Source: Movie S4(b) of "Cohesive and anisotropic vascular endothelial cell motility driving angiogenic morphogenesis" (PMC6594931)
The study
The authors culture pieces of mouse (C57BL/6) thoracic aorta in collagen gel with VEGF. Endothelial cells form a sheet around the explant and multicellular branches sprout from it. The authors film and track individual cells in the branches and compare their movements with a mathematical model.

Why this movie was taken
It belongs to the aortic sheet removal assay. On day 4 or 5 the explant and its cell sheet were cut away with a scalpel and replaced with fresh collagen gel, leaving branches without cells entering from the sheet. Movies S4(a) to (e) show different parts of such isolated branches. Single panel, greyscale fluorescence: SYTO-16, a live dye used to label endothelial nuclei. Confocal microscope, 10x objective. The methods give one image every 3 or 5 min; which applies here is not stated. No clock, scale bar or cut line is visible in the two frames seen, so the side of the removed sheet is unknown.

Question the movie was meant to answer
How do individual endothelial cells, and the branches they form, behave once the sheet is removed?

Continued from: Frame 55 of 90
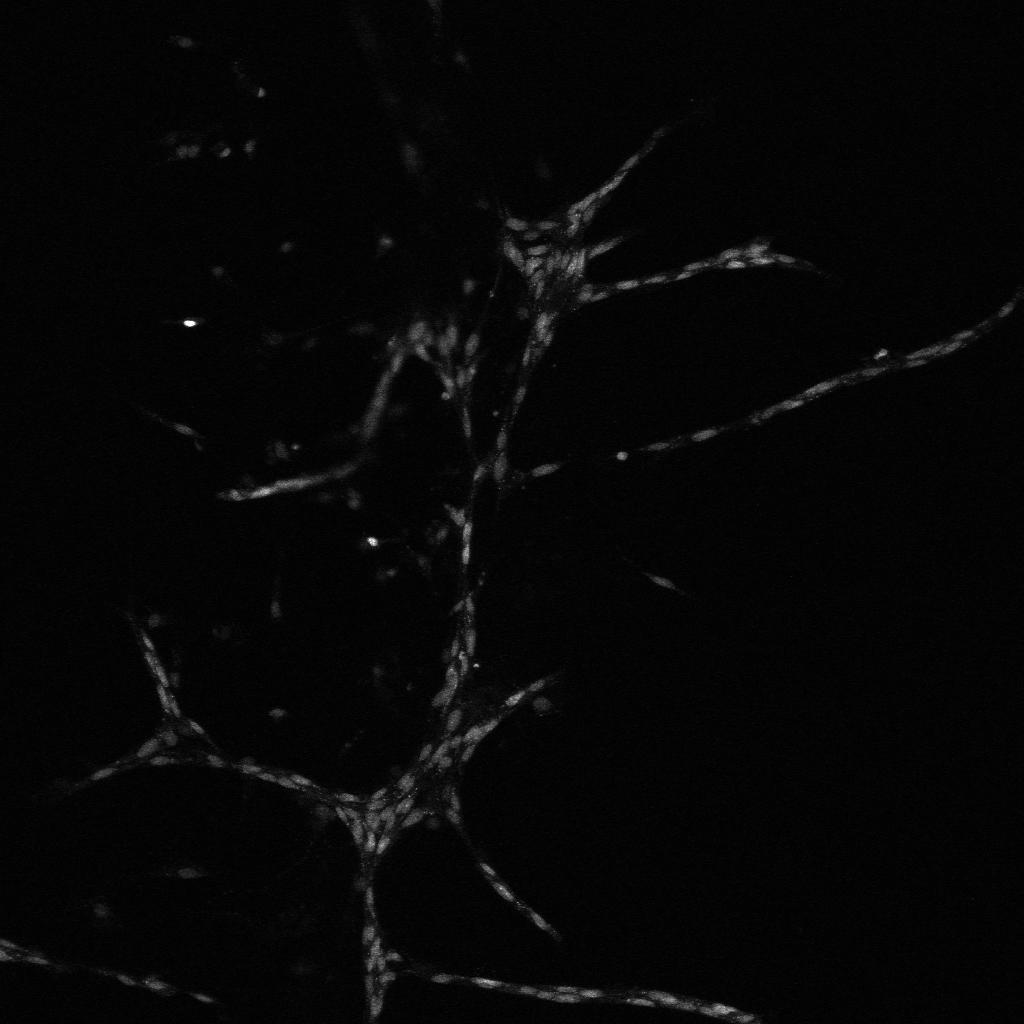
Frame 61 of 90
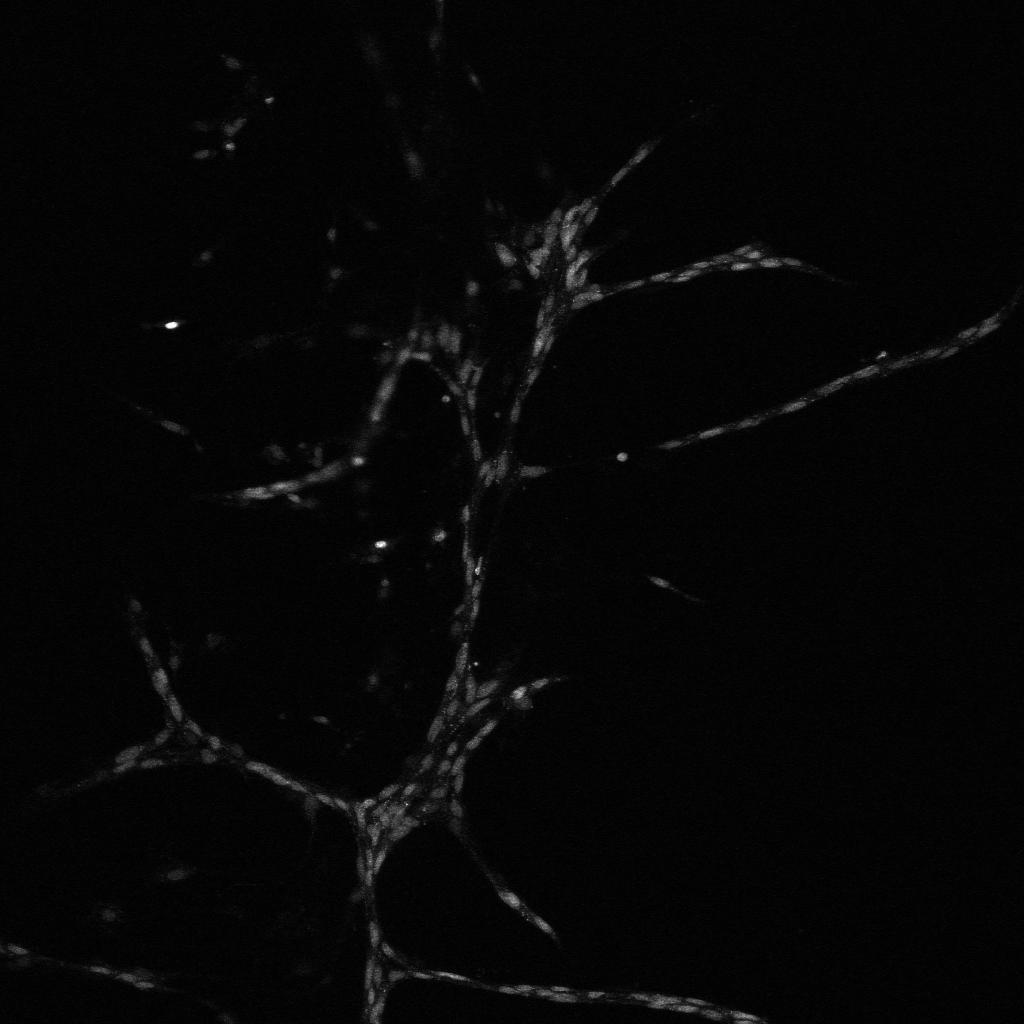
The endothelial cells keep moving through the network, but one in the trunk's narrow middle probably dies. Its nucleus rounds up, condenses into a brilliant compact body for several frames, then collapses to a small fleck at the trunk's edge. The condensation could have been mitotic, but no daughter pair is visible. Neighbouring nuclei stay aligned past the site, so the trunk survives the loss.

The long branch does not gain the populated reconnection I expected: the nucleus nearest the trunk draws into it while the column beyond edges outward, widening the nucleus-free gap. Cells instead fill the upper-left junction's link to the trunk, with one arching around the bend.

At the upper junction, the small spur disappears and nuclei crowd along the axis feeding the uppermost and forked branches, while the fork's lower arm lengthens slightly. At the lower-left group, a round, fainter nucleus that lay beside the upward arm moves onto its end and then leads it. The thin lower spur's nuclei shift outward without tip gain, leaving its stalk sparser, so supply and elongation remain uncoupled.

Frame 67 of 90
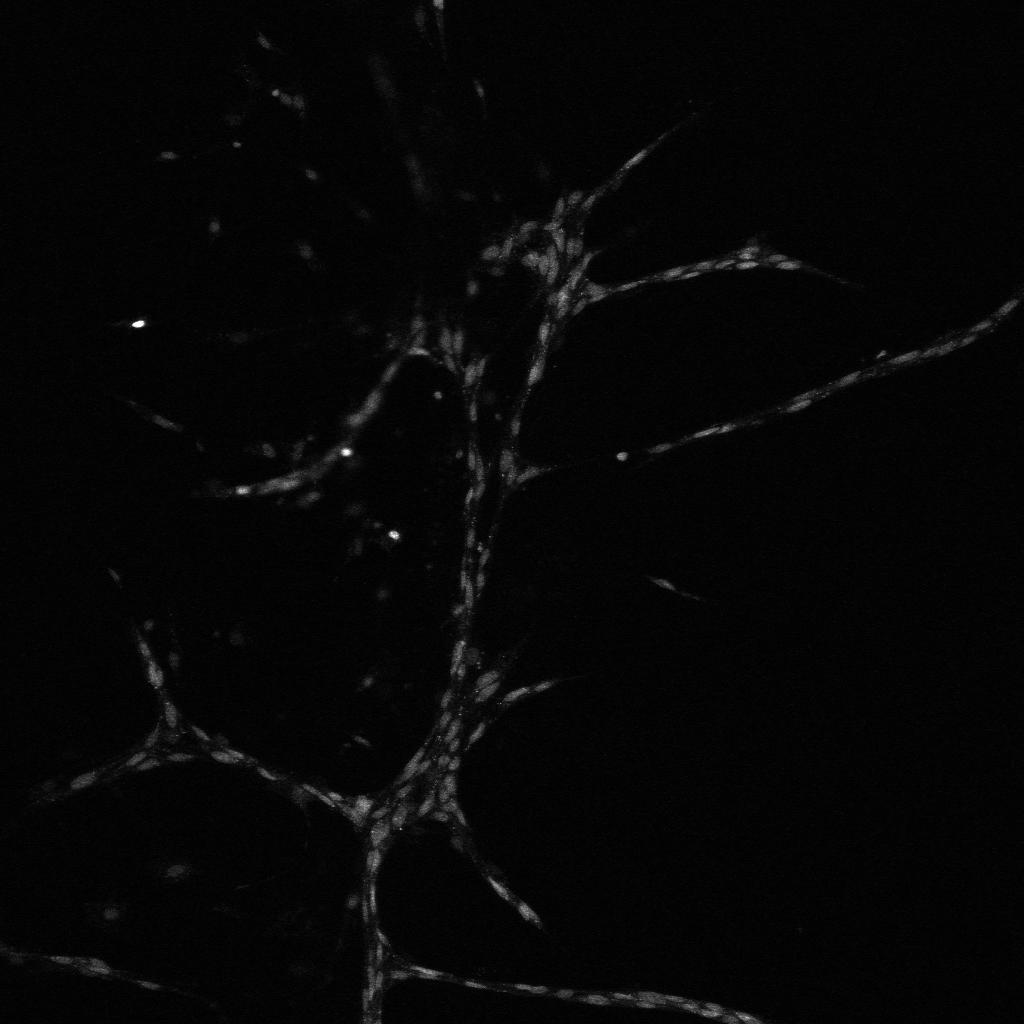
The endothelial cells unzip the upper fork of the trunk into two partly separate files. Nuclei from the upper-left junction now line up straight down into the trunk, while those on the route to the upper junction cluster by the long branch's base, linked to the trunk below only by a thin strand. The fork shifts downward, so existing cells rebuild it; probably pull along each file outweighed the junctions between them.

The long branch stretches both ways: its leading nuclei advance while its rear nucleus edges back toward the trunk, so the gap's widening was again temporary. In the lower-left group, the round cell at the end of the upward arm condenses and then appears as two small nuclei, most likely a division. One moves off alone beyond the arm while the other stays at its end. The pair separates as the earlier faint pairs did, so this may be another mural-like cell rather than endothelium. Nuclei also advance along the outward arm. The thin lower spur's tip retreats although its leading nucleus moves outward.

Upper-junction cells spread in an arc toward the upper-left junction, possibly another bridging attempt. In the left-hand group, a nucleus near the outer end becomes compact and bright, either dying or entering mitosis.

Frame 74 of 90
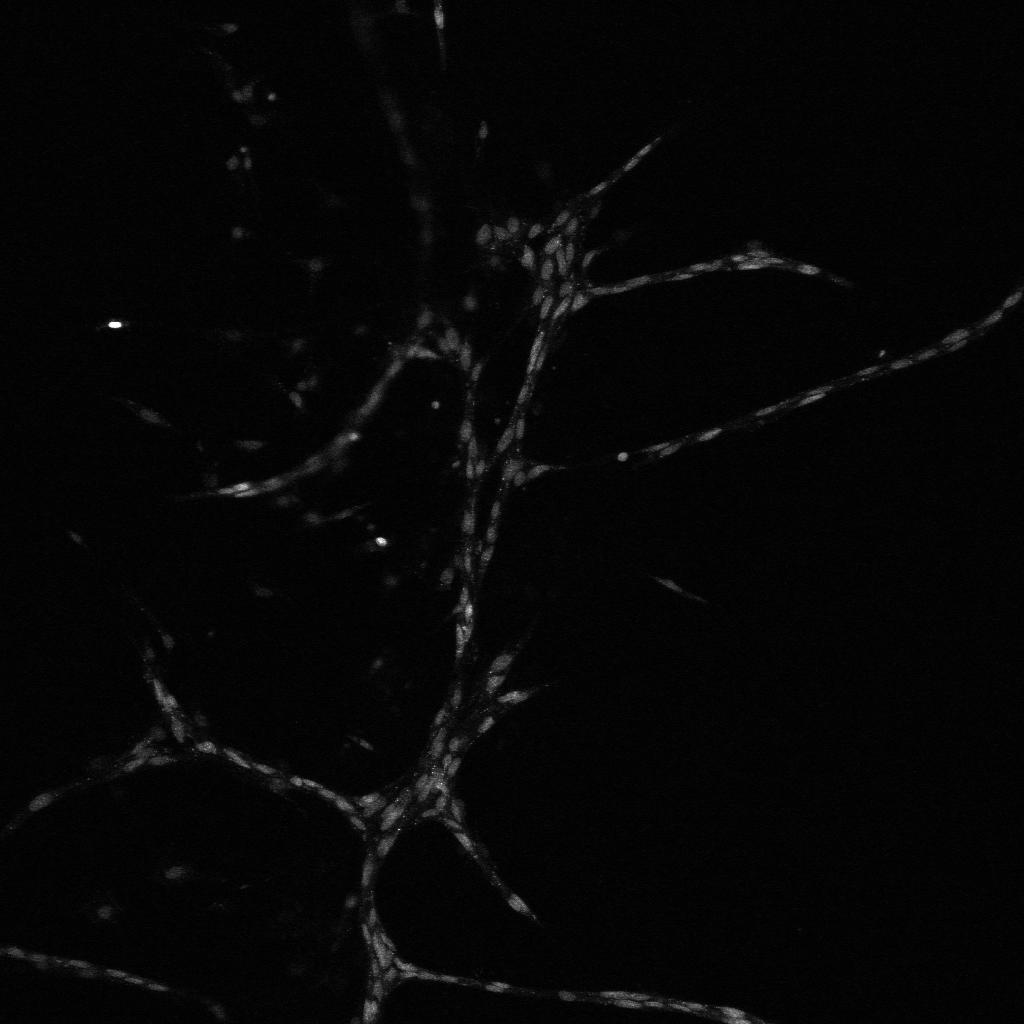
The endothelial cells refill the thin strand below the long branch's base, so the two files split from the trunk both stay populated. Stocking them probably costs the trunk: a sparse stretch opens just above the broad spur, where nuclei had been continuous. At the long branch's base, a nucleus stretches outward along the faint strand, but the gap ahead still holds no nuclei.

In the lower-left group, the upward arm draws back: its own nuclei slide toward the junction and the daughter left at its end falls back with them. A second faint cell on its flank passes the tip behind a long fine process, so cells beside a branch move independently of it. The outward arm does the opposite: its front nucleus advances and its tip reaches the field edge. Beside the retreating broad spur, the rounded nucleus lengthens and moves out behind a tapered process, so a neighbour may be starting a spur of its own.

The upper-junction arc forms no bridge, though the branch above sends nuclei down toward the upper-left junction. The left-hand group's bright end nucleus elongates without fragmenting or visibly dividing, so my suggestion of death or mitosis is unsupported.

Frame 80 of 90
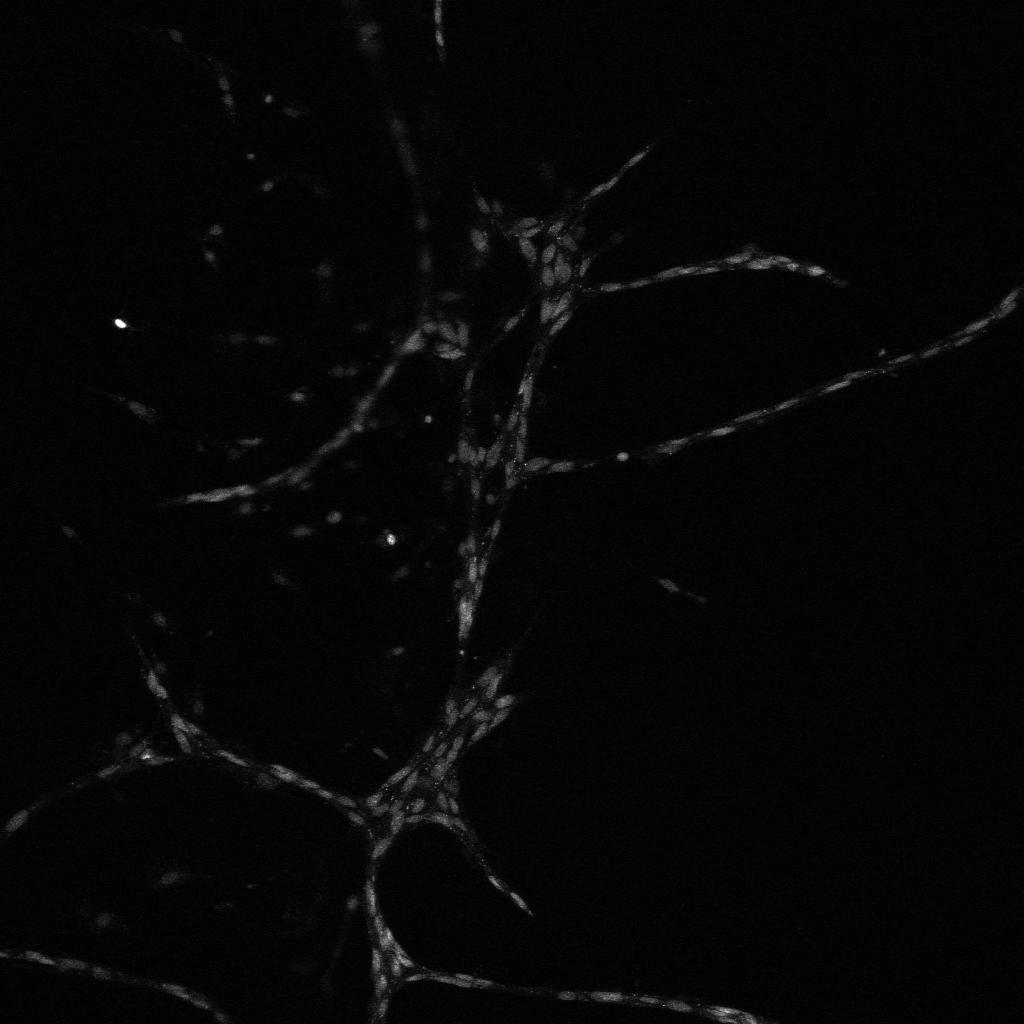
The endothelial cells pull apart the trunk's middle while rejoining its two upper files. The last nuclei above the sparse stretch form a tapered end, and below it cells gather into a dense group at the broad spur, leaving almost no nuclei between them. A thin link may persist, but tension towards both groups probably drains this segment. Beside the broad spur, the neighbour's spur loses a little ground, but its nucleus still lies behind a fine process, so it is not abandoned.

Near the long branch's base, nuclei gather across the gap between the files, partly reversing their separation. Above, the left file empties, and a cell from beneath the upper junction stretches obliquely towards it, probably making a new bridge by a different route. On the long branch, trunk cells advance outward, one behind another, shifting the nucleus-free gap away from the trunk.

The thin lower spur's stalk empties as its tip slips back, whereas the left-hand group's tip and the lower-left outward arm's front nucleus advance, so growth stays local.

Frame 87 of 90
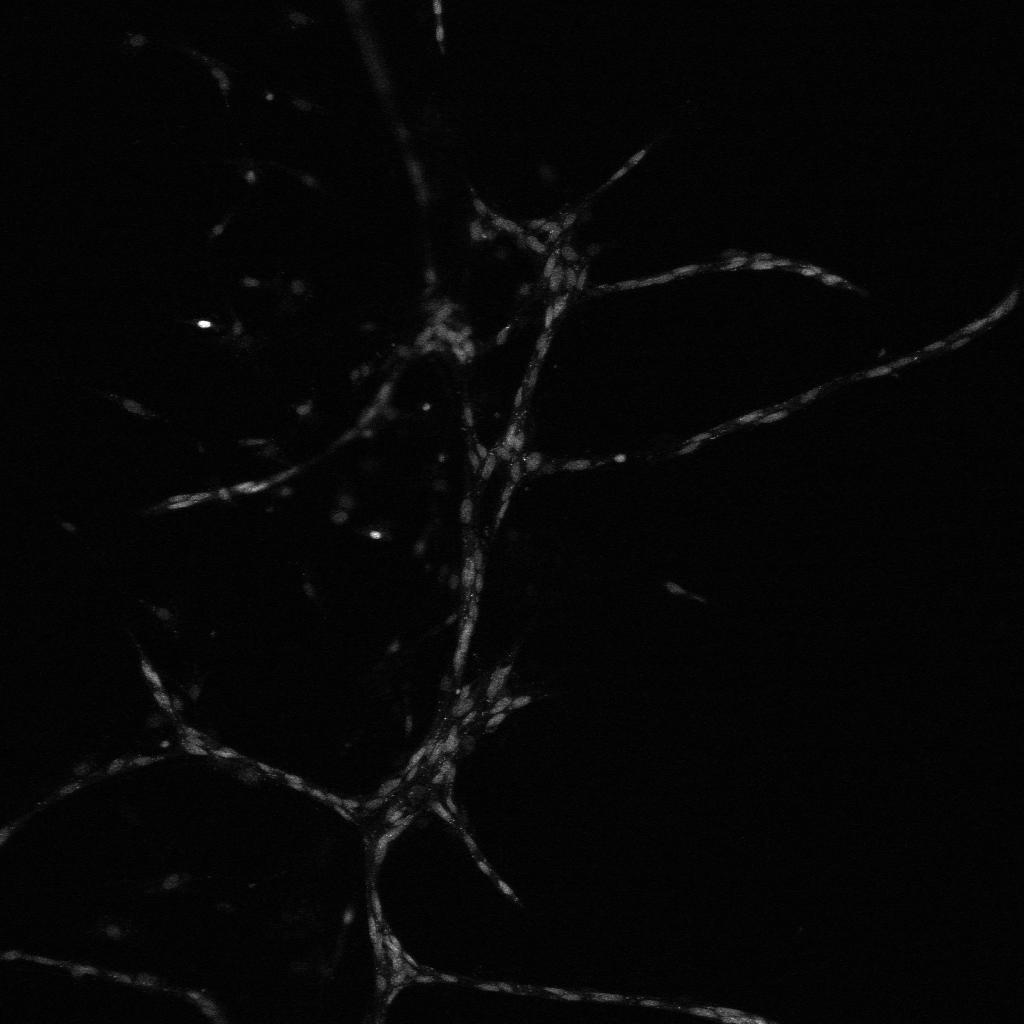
The endothelial cells rejoin the trunk across the stretch that had nearly lost its nuclei. The tapered end of the upper part reaches progressively downward and its nuclei line up with those of the lower group, so that break was not final. A thin link probably persisted and guided them.

At the upper fork, the oblique bridge's nucleus slides closer to the upper-left junction, and others line up in the file beneath it, partly restocking it. The long branch's column moves outward, leaving one trunk cell to follow and a wider nucleus-free gap. The left-hand group's tip nuclei likewise advance as the neck behind thins. The forked branch gains length as its cells draw into one file, while the thin lower spur retreats again.

One very bright, compact body left of the network travels steadily toward it, unlike its neighbours. It is probably a living migratory cell, so my reading of such bodies as dying was too broad.

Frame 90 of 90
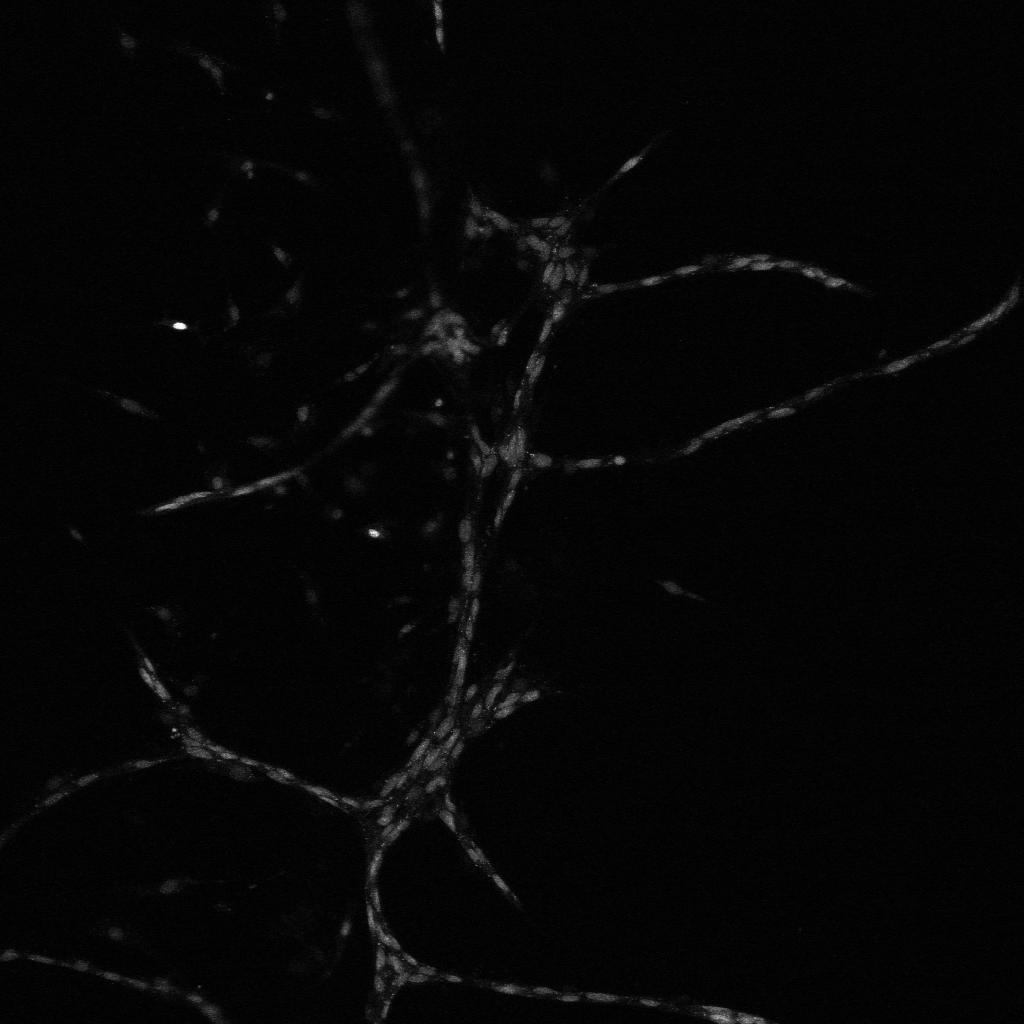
The endothelial cells secure the trunk's middle: nuclei now run from its upper part into the lower group without a break, so the rejoining holds to the end of the movie. Just above, the left file empties again as its nuclei draw down into the fork, so the restocking I described was brief. The oblique bridge's nucleus stays beside the upper-left junction without a continuous file behind it.

Cells fan outward in the broad spur. In the uppermost branch, the leading nucleus slips back as a follower closes up on it, leaving the neck thin. Long-branch nuclei still edge outward, but the gap behind them hardly changes. The motile bright body now moves away from the network and then pauses, so recruitment is not supported, though its movement still suggests a living cell.

Over the movie, cells already present kept reshaping branches without the sheet, mainly by two-way movement and exchange. One cell clearly divided within a branch, while other divisions were in faint cells beside branches that may not be endothelial. Sustained elongation was local and often left sparse stretches behind.

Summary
Endothelial cells here behave as a loose collective: junctions keep them in files, yet they reverse, slip past one another and swap branches. No clock is shown, so times are frame numbers. At frame 1 the trunk holds cells several abreast; by frame 36 its middle is a near single file, as trunk cells have moved into links and junctions. One cell runs from the upper-left junction to the trunk, makes a U-turn and climbs back (20–33). The upper bridge parts by frame 20, re-forms at 29–32, breaks by 40 and fails again at 55. The left-hand group joins the upper-left junction's arm at about 26. The trunk's middle nearly empties at 80 and rejoins by 87–90. The long, lower right-hand and lower-left outward branches lengthen to the field edge, and the left-hand group and, after frame 61, the forked branch also extend. The uppermost branch retracts, and the thin lower spur extends, then retreats. One cell divides within its branch (29–32), and fainter cells beside branches divide at 10–12, 36–39 and probably 62–65. Nuclei probably die at 4–6, 7–9, 20–23 and 56–61. Tip traction, junctional pull and matrix grip probably decide each outcome locally.

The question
Partly answered. Without the sheet, individual cells keep moving both ways (frames 6, 17, 26, 49), and some branches still elongate. They do so largely by spreading cells already present, leaving sparse or nucleus-free stretches, as on the long branch at 61. Supply and tip advance are only loosely coupled: nuclei stream into the right-hand branch up to frame 29 for little tip gain before it forks, and the thin spur's leading nuclei move outward as its tip stalls or retreats (61, 67). Nuclei filling the uppermost branch's neck at 17 and 40 came mostly from its outer end, so they are not evidence of supply. Division contributes at least once inside a branch, and the upward arm probably recruits an outside cell at 16–23. The movie cannot say whether elongation is slower than normal: there is no sheet-intact comparison in it, no scale or stated interval, the cut is unseen, and cells could enter from outside the field or focal plane. The paper's Movie S1 shows a branch beside a dense cell mass filling with nuclei from its base, but at another magnification, so rates cannot be compared.

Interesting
First, nucleus-free strands are repeatedly reoccupied (short middle branch, 29 to 36; long branch, 61 to 90; trunk middle, 80 to 90). Thin cytoplasmic links or matrix tracks may guide cells back. Reoccupation is clear, the mechanism a guess. Membrane and collagen IV labelling, plus laser cutting of bare strands, would separate these.

Second, the two upper junctions seem to compete for bridge cells, with opposite winners at 20 and 36. This suggests shifting tension or adhesion. I am confident of the reversals, less so of the cause. Laser ablation with VE-cadherin imaging, or myosin inhibition, could test it.

Third, not every labelled nucleus need be endothelial. Faint, round nuclei beside branches divide and their daughters move apart, as reported for pericytes in aortic cultures [PMC6770602]. Compact bright bodies also differ: one on the long branch stays put from 1 to 90 as cells move around it, while others left of the network travel. A solitary nucleus near the long branch becomes spindle-shaped by 20 and persists to 90. Identities are uncertain. Caspase reporters and CD31, F4/80 and NG2 staining would tell.

